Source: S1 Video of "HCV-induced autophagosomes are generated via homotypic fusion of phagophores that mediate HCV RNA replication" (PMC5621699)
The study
The authors use human Huh7 hepatoma cells that are nutrient-starved, infected with HCV, or carry an HCV subgenomic replicon (a self-replicating viral RNA encoding the nonstructural proteins NS3-NS5B). They study the membranes of autophagy: phagophores (crescent-shaped precursors) and autophagosomes (closed double-membrane vesicles).

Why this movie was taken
It is the live-imaging record of replicon cells; a separate movie shows nutrient-starved Huh7 cells. The replicon cells stably express LC3 tagged with GFP (green, used as an autophagosome marker) and were transfected for 2 days with mCherry-ATG5 (red, used as a phagophore marker). ER Tracker Blue, added for 40 minutes before imaging, stains the endoplasmic reticulum (blue). Red and green overlap looks yellow; red and blue overlap looks magenta. Single merged panel with a printed clock, 0 to 40 min. Images were taken every 8 min, so the file's 90 frames hold far more frames than the stated time points; how the extra frames were made is not stated. No scale given.

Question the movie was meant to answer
How do the ATG5, LC3 and ER signals relate to one another in space over time in replicon cells, and on what timescale does any change occur?

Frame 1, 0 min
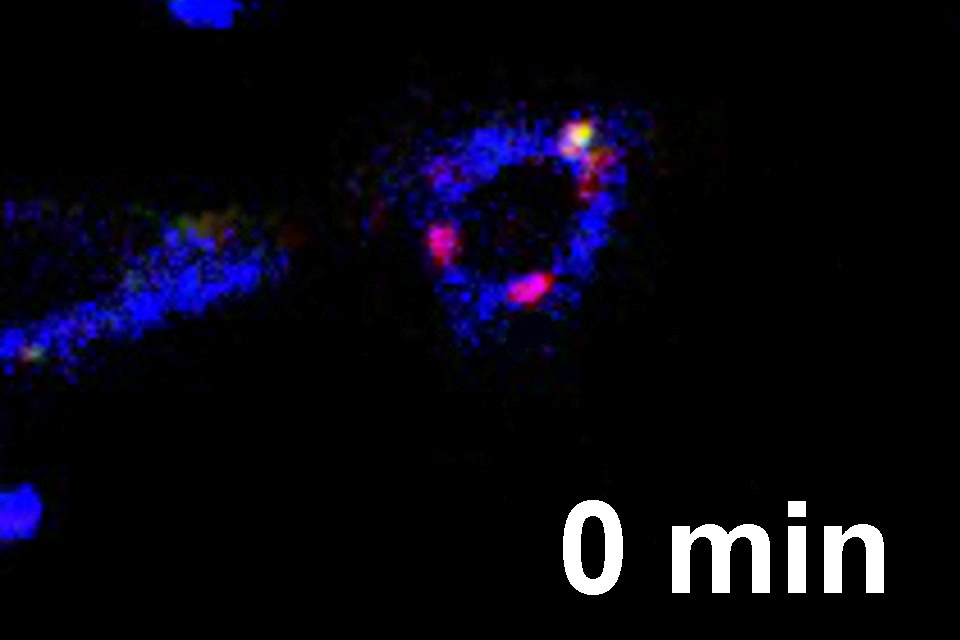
This is a human hepatoma cell in which HCV replicon RNA directs synthesis of NS3-NS5B, proteins known from other work to remodel ER membranes and stimulate autophagy. Phagophores often arise in close contact with the ER. There the ATG12-ATG5-ATG16L1 complex helps attach LC3 to lipid; as the phagophore expands and closes, ATG5 normally leaves while some LC3 remains. A maturing structure should therefore pass from ATG5 alone, through ATG5 with LC3, to LC3 alone. The movie asks whether this happens on the ER in replicon cells, and how fast.

At the start, the main cell's ER surrounds a dark space, almost certainly the nucleus, and several ATG5 foci sit within this perinuclear ER. Two of them overlap ER Tracker with little detectable LC3, as expected of early phagophores still associated with the ER. A third, on the opposite side of the nucleus, carries both ATG5 and LC3 beside a weaker, ATG5-rich patch, so LC3 has probably already been recruited there. Sites at different stages thus seem to coexist. The neighbouring cell has only faint ATG5/LC3 signal along its ER. At this resolution, overlap shows proximity rather than membrane continuity, and foci of overexpressed ATG5 could include protein aggregates.

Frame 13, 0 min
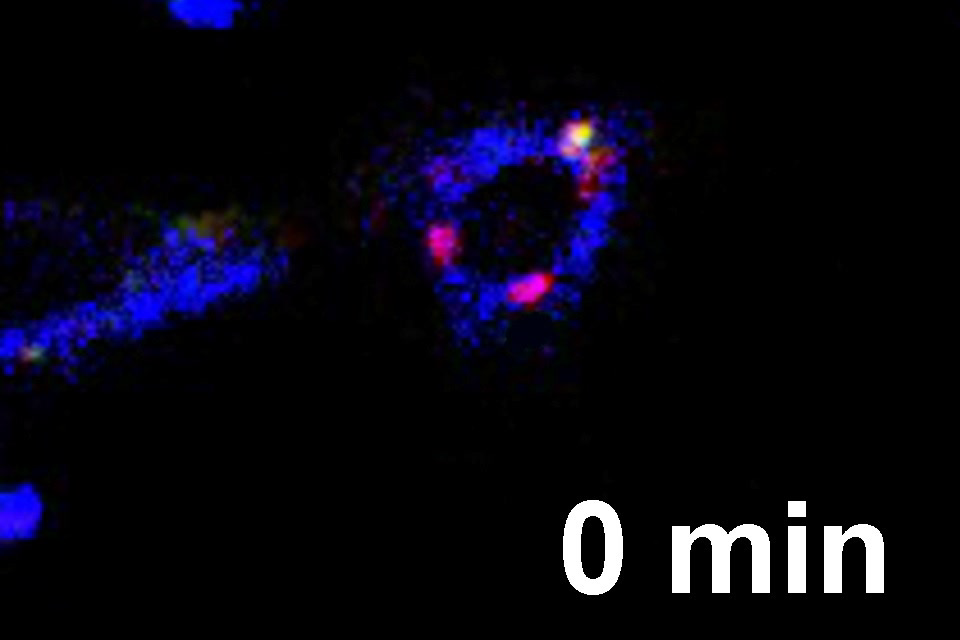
The cell has not visibly changed: the ATG5 foci, the site carrying both ATG5 and LC3, and the perinuclear ER all keep their positions and signal balance. Because the clock still reads 0 min and images were taken every 8 min, this is almost certainly the same time point held on screen. It therefore says nothing about whether the phagophores are stable or stalled.

The starting state does show one more thing about the LC3-positive site. Its ATG5/LC3 core has a paler flank where ER Tracker also overlaps, so this structure probably still lies against the ER after recruiting LC3. Whether it later separates from the ER and loses ATG5, and whether the two LC3-poor foci gain LC3, can only be judged from the next acquired time point.

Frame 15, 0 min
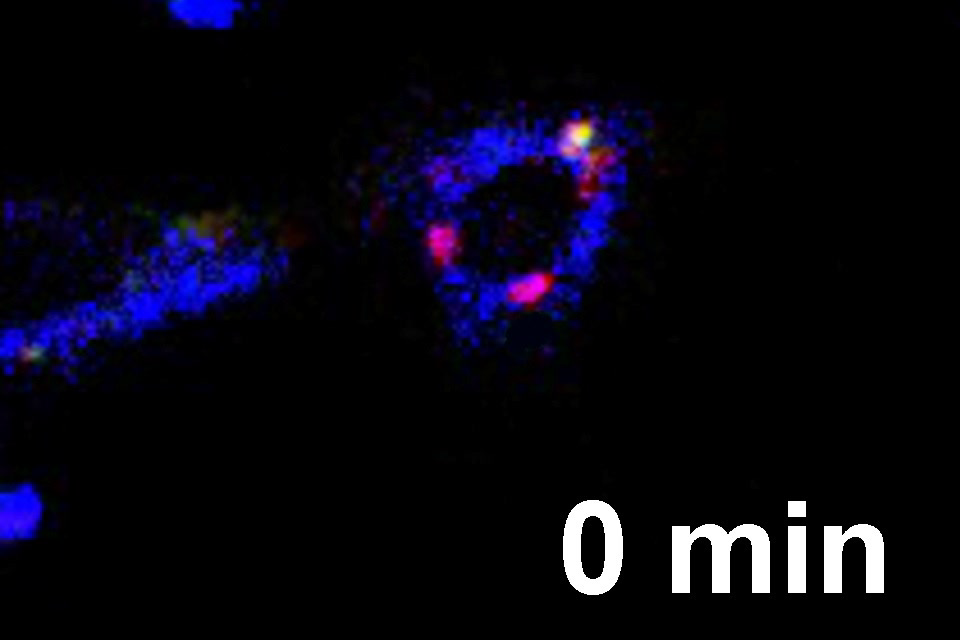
The replicon cell is still at its starting state: the two LC3-poor ATG5 foci, the site with both ATG5 and LC3, and the surrounding ER match the previous view in place and signal balance. With the clock still at 0 min, this is almost certainly the same acquisition held on screen, so it cannot show whether LC3 recruitment is slow or stalled.

One spatial detail adds to the picture. In the elongated LC3-poor focus beside the nucleus, ATG5 overlaps ER Tracker through most of its length, but one end has ATG5 with little ER signal. That could be a phagophore edge extending beyond the ER, although uneven dye signal or a small offset between channels would look the same. If it is a growing phagophore, LC3 should appear there at a later time point; an inert ATG5 aggregate would probably stay LC3-poor.

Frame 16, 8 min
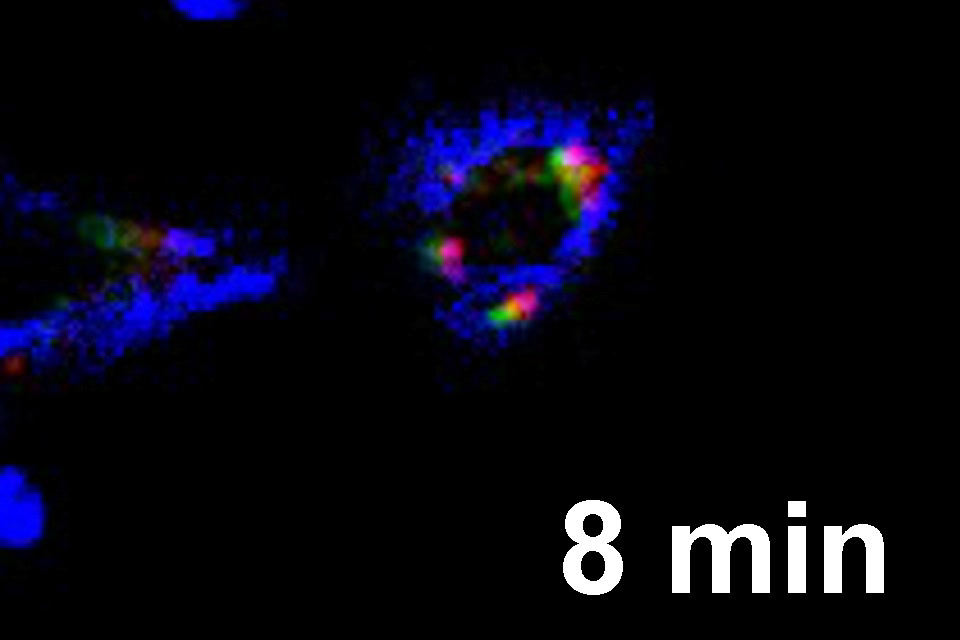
Both ATG5 foci that lacked LC3 show it 8 min later, as expected if they are active phagophores where the ATG5 complex is driving LC3 lipidation, although LC3 joining a protein aggregate is not excluded. The elongated focus now grades from ATG5 with ER, through ATG5 with LC3, to LC3 alone, and the focus on the nucleus's flank has weaker LC3 on its outer side. ATG5 persists at both, and the site that already had LC3 has more of it.

LC3 lies to the same side of ATG5 at all three sites and by about the same distance, roughly an eighth of the nuclear width. Phagophores on opposite sides of a nucleus would hardly be oriented in step, so a channel offset or movement between exposures is the likeliest cause, and neither a handover nor a growth direction can be read from the gradient. It would not explain the new LC3 signal, because the ATG5 foci were at least as bright at 0 min with almost no LC3 there.

The ATG5 foci and the ER have also shifted in opposite directions since 0 min, so their altered overlap need not mean altered contact.

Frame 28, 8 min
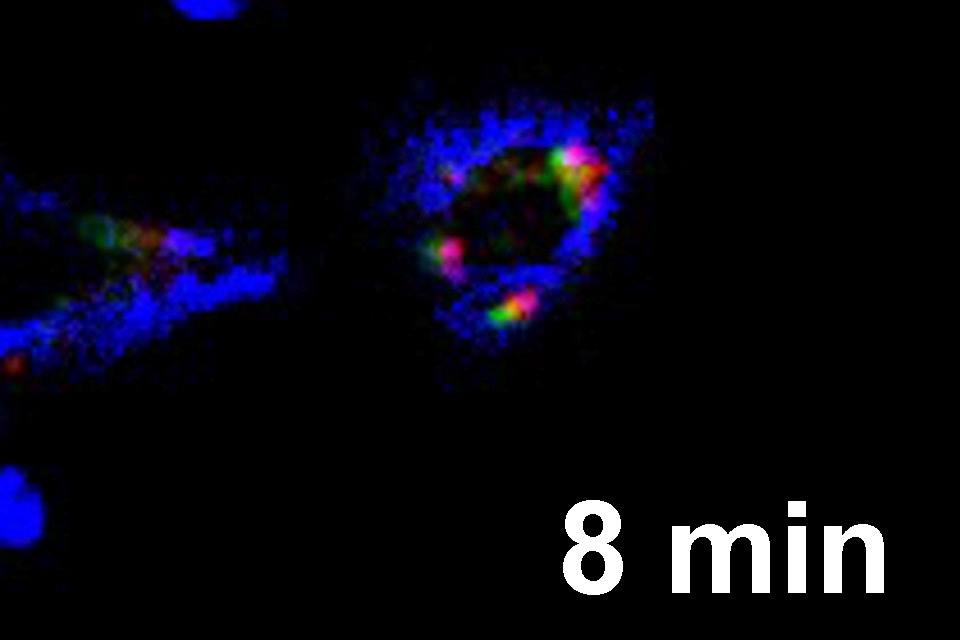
The replicon cell has not visibly changed: all three perinuclear sites keep the same balance of ATG5, LC3 and ER signal. With the clock still at 8 min, this is almost certainly the same acquisition held on screen, so the persistence of ATG5 beside LC3 here says nothing about how long the two proteins stay together.

The neighbouring cell shows a fainter version of the same arrangement, with LC3 at one end, ATG5 with some LC3 in the middle, and ER-rich signal at the other end. LC3 again lies to the same side, but there the spacing is about two and a half times that in the main cell, so a single fixed channel offset is not enough. Because the spacing is nearly equal at the three sites within the main cell, the simpler reading is that each cell moved by its own amount between the two exposures. Separate LC3 and ATG5 membrane domains remain possible but are not needed. The next acquisition should show whether ATG5 leaves while LC3 remains.

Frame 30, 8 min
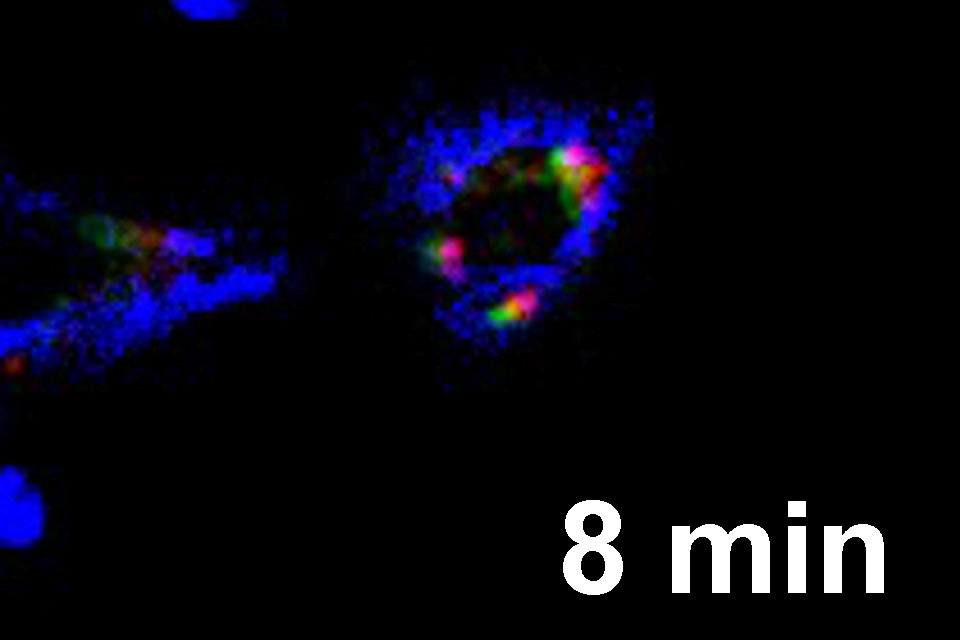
The replicon cell has not visibly changed: all three ATG5/LC3 sites and the surrounding ER keep their positions and signal balance. The clock still reads 8 min, so this is almost certainly the same acquisition held on screen and gives no new information about how fast ATG5 leaves.

The arrangement around the nucleus does bear on the LC3-ATG5 separation. At the flank focus, LC3 lies on the side away from the nucleus, whereas at the large site across the nucleus much of the LC3 lies on the nuclear side. The phagophores therefore show no common polarity relative to the nucleus. Each could be oriented independently, but a shared direction across the cell is also what a channel offset or movement between exposures would produce, so the separation remains weak evidence that LC3 and ATG5 occupy distinct membrane domains. Loss of ATG5 from a site that keeps LC3 would be stronger evidence of maturation.

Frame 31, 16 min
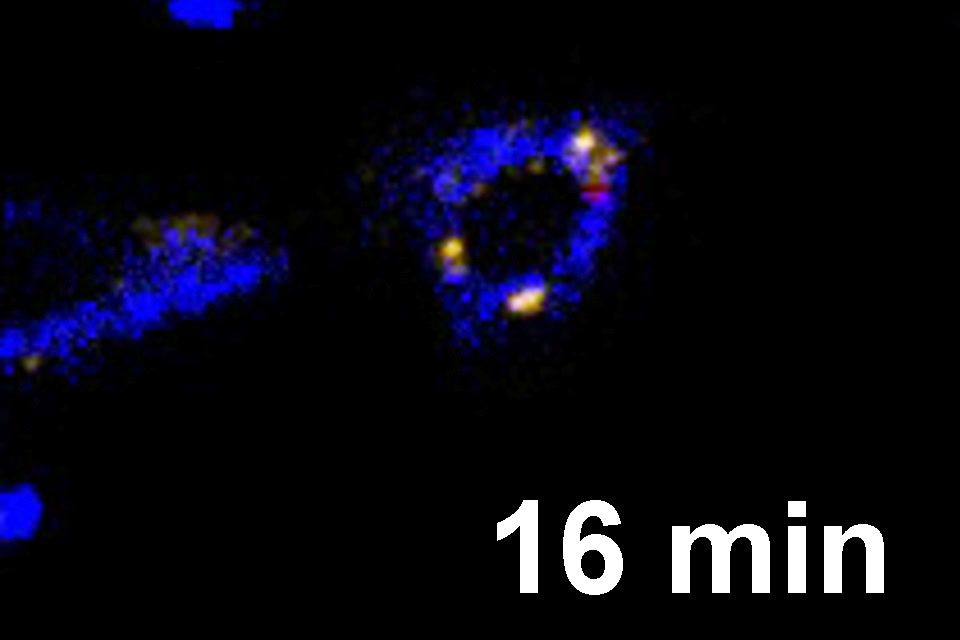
The ATG5 and LC3 signals now coincide at the elongated and nuclear-flank foci, as expected while the ATG5 complex is attaching LC3 to a phagophore, but the match is too complete to prove it. LC3 signal is about three-quarters of the ATG5 signal at both foci, in the neighbouring cell and even in the faint specks between them. Two independent proteins would rarely keep one ratio everywhere, so crosstalk between the fluorophores, or one signal shown in both channels, is at least as likely. Neither focus shows an LC3-only portion, so ATG5 loss is not evident. The 8 min separation vanished at every site at once, which supports movement or misalignment as its cause.

The ER pattern repeats that of 0 min down to its fine grain, although all three ATG5 foci have shifted by about a tenth of the nuclear width. A living ER would not return so exactly, so the 0 min ER image is probably shown again, and the overlap does not report ER contact at 16 min.

The large site has one ATG5-rich, LC3-poor patch beside the ER. LC3 stops there along a straight line while ATG5 continues at full strength, so an interrupted LC3 image is likelier than an earlier-stage phagophore.

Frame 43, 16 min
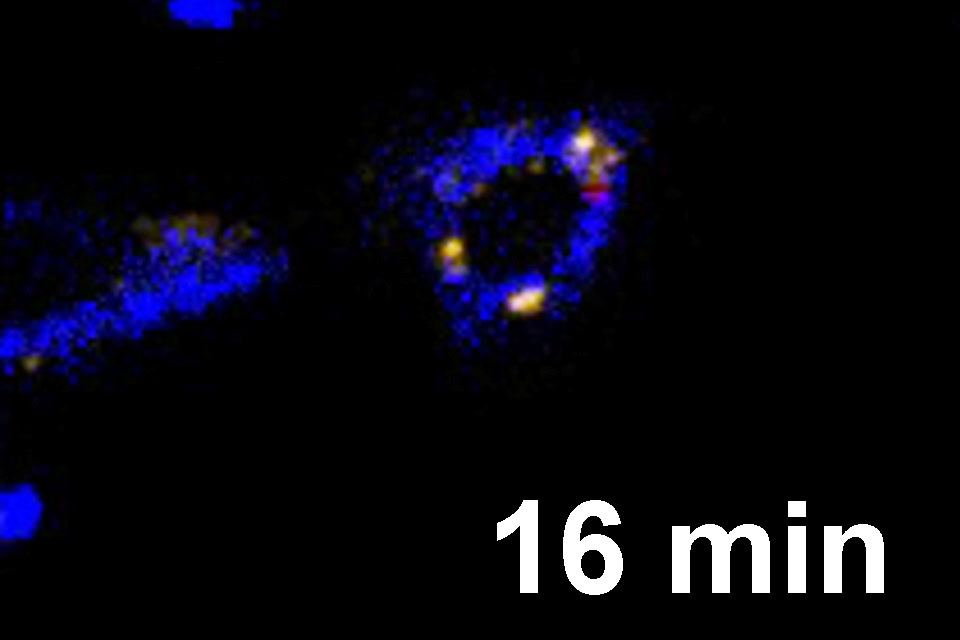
The replicon cell has not visibly changed: ATG5 and LC3 still coincide at the elongated and nuclear-flank foci, and the large site keeps its LC3-poor ATG5 patch. The clock still reads 16 min, so this is almost certainly the same acquisition held on screen and says nothing about how long ATG5 stays on LC3-positive membranes.

Besides the three main sites, the main cell has a few faint spots with both ATG5 and LC3 along the nuclear side of its ER, and the neighbouring cell has similar weak signal along its ER. They could be smaller or out-of-focus phagophores. However, they carry the two markers in much the same ratio as the bright foci, and so does the faint grain around them, so they may be ATG5 signal appearing in both channels and do not by themselves show LC3 on membrane. None is clearly LC3 alone, so no completed handover is evident in either cell. The cytosolic GFP-LC3 expected in such cells is barely visible, suggesting that weak signal falls below the display range; "LC3-poor" therefore need not mean LC3-free.

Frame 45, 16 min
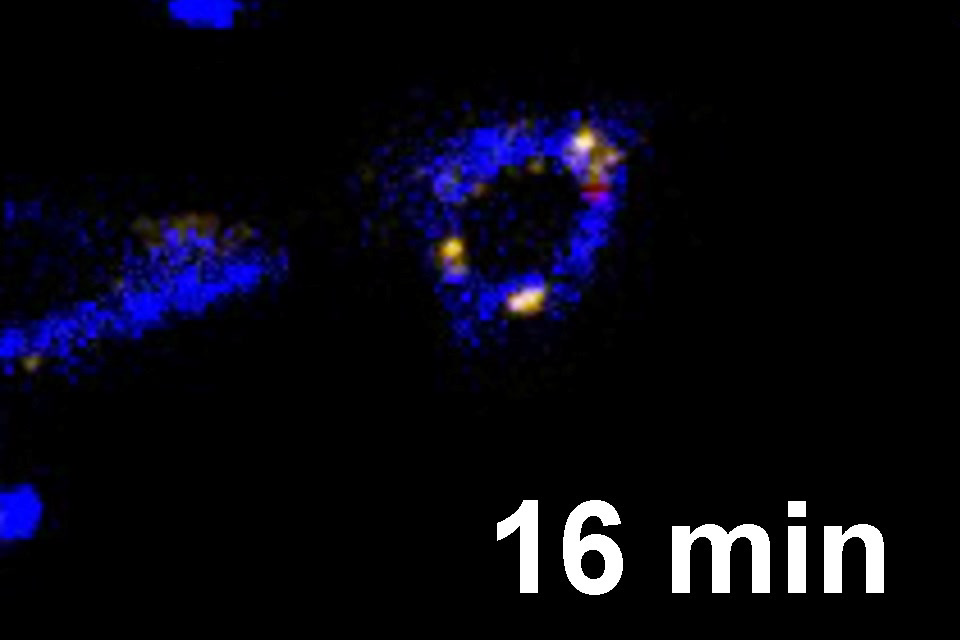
The replicon cell has not visibly changed: ATG5 and LC3 still coincide at the elongated and nuclear-flank foci, and the large site keeps its LC3-poor ATG5 patch. The clock still reads 16 min, so this is almost certainly the same acquisition held on screen.

ATG5 has been present at all three perinuclear sites at 0, 8 and 16 min, and the two compact foci have kept nearly the same size and shape. A single phagophore would be expected to grow and then lose ATG5. Such constancy therefore fits a slow or stalled phagophore, a stretch of ER producing phagophores in succession, or a stable aggregate of overexpressed ATG5. In HCV replicon cells, autophagosome maturation is known to be inefficient because NS4B induces Rubicon, which restrains fusion with lysosomes (PMC4373777). That step comes after closure, so it would not by itself explain why ATG5 stays. Sampling every 8 min would miss rapid turnover, and the repeated ER image makes the stated spacing of these time points less secure.

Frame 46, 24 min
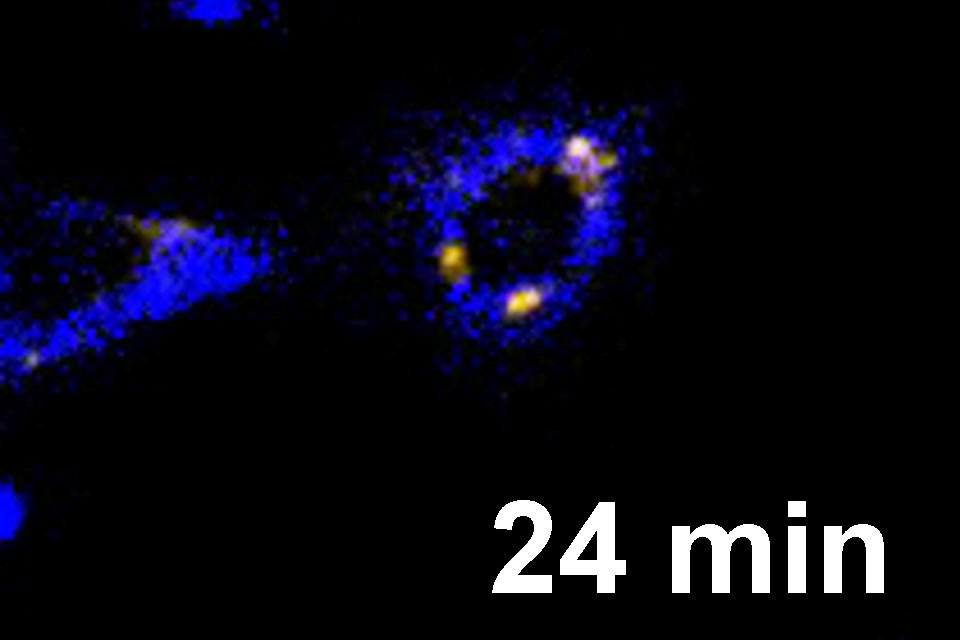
The two markers still coincide at all three sites at 24 min, with no LC3-only portion, so no handover is visible. LC3 again stays at about three-quarters of the ATG5 signal in both cells, from bright foci to faint grain, so crosstalk or a shared signal could produce the match. Continued ATG5 at the same places fits delayed maturation, successive phagophores at one site, or stable ATG5 aggregates.

The ER has a new pattern here, different from those at 0 and 16 min and at 8 min. The nuclear-flank focus has little ER overlap, the elongated focus overlaps ER Tracker mainly at one end, and the large site overlaps it strongly. The neighbouring cell's ER now overlaps weak ATG5/LC3 signal that it previously bordered. Because the ER shown at 16 min was probably the 0 min image, these differences cannot be dated to the last 8 min, and they do not show phagophores detaching.

The large site's LC3-poor ATG5 patch is gone: both markers now continue through that region. This supports an interrupted LC3 image at 16 min rather than a phagophore that has since gained LC3.

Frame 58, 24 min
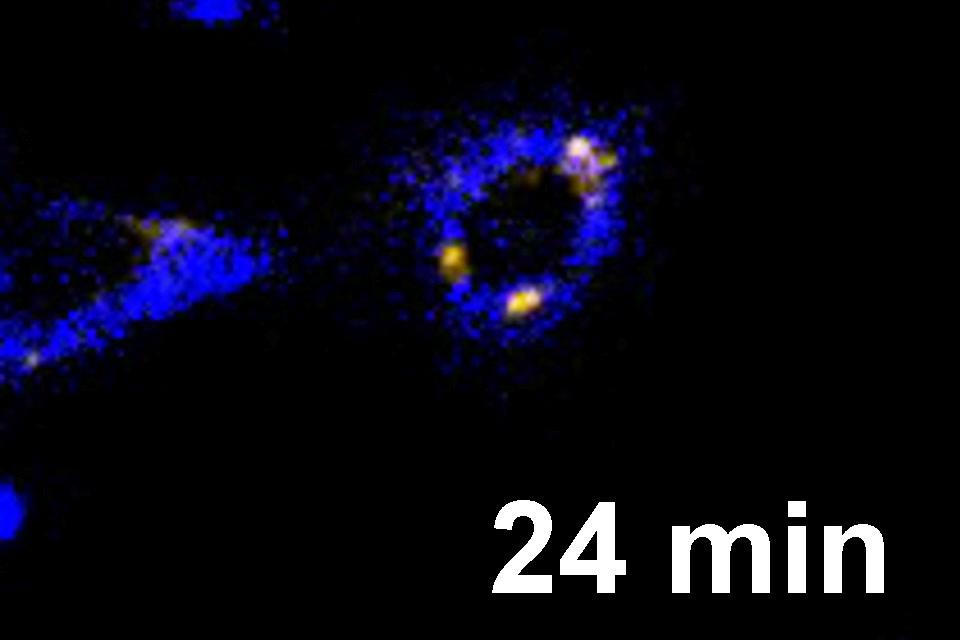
The replicon cell has not visibly changed: all three perinuclear sites keep ATG5 and LC3 together, and the ER around them is the same. The clock still reads 24 min, so this is almost certainly the same acquisition held on screen and adds nothing about how long ATG5 stays.

The flank focus does show why low ER overlap need not mean lost contact. It lies in line with the perinuclear ER, filling a gap with ER at both ends, rather than moving out into the cytosol. A phagophore lined by ER cisternae on both sides, an arrangement known from electron tomography of other mammalian cells (PMC9562894), could look like this.

The large site varies slightly in its balance of LC3 and ATG5, but no more than the two compact foci do within themselves. It gives no evidence of several phagophores at different stages, and no part of it is clearly LC3 alone.

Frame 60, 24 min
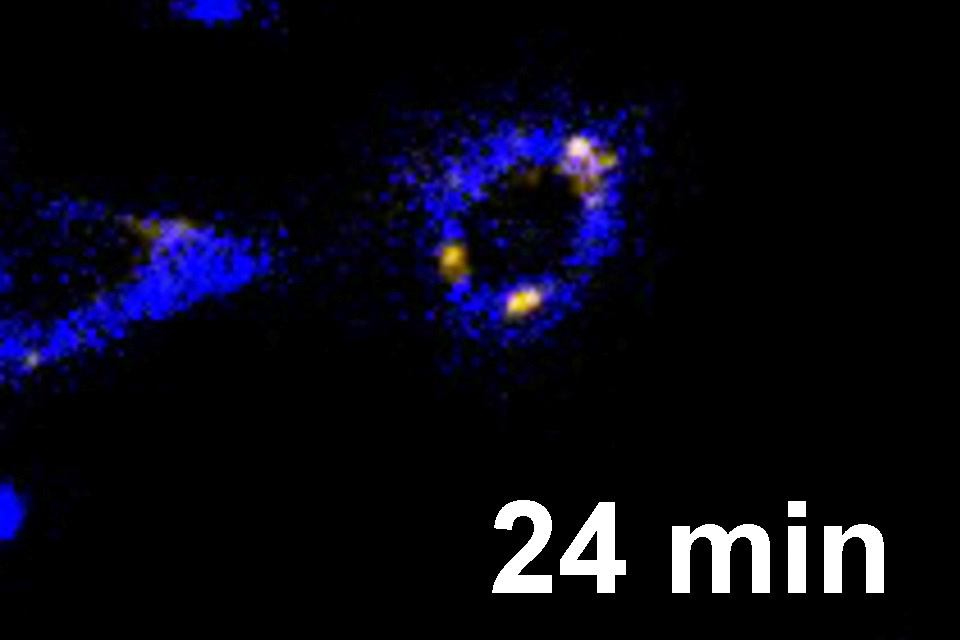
The replicon cell has not visibly changed: the three perinuclear sites keep ATG5 and LC3 together, with the same ER around them. The clock still reads 24 min, so this is almost certainly the same acquisition held on screen and adds nothing about when ATG5 leaves.

This time point does help in judging the ER overlap. The elongated focus is bright for ATG5 and LC3 along its length, yet ER Tracker overlaps strongly at only one end, and the flank focus has both proteins with little ER signal. Bleed-through from bright ATG5 or LC3 should have added ER signal to both, so crosstalk into the ER channel is not what produces the overlap at the large site and the elongated focus's end. That does not rule out crosstalk between ATG5 and LC3 themselves, which keep one ratio across the cell. The uniform ratio therefore cannot stage the phagophores, and differences in ER overlap cannot be tied to stage either.

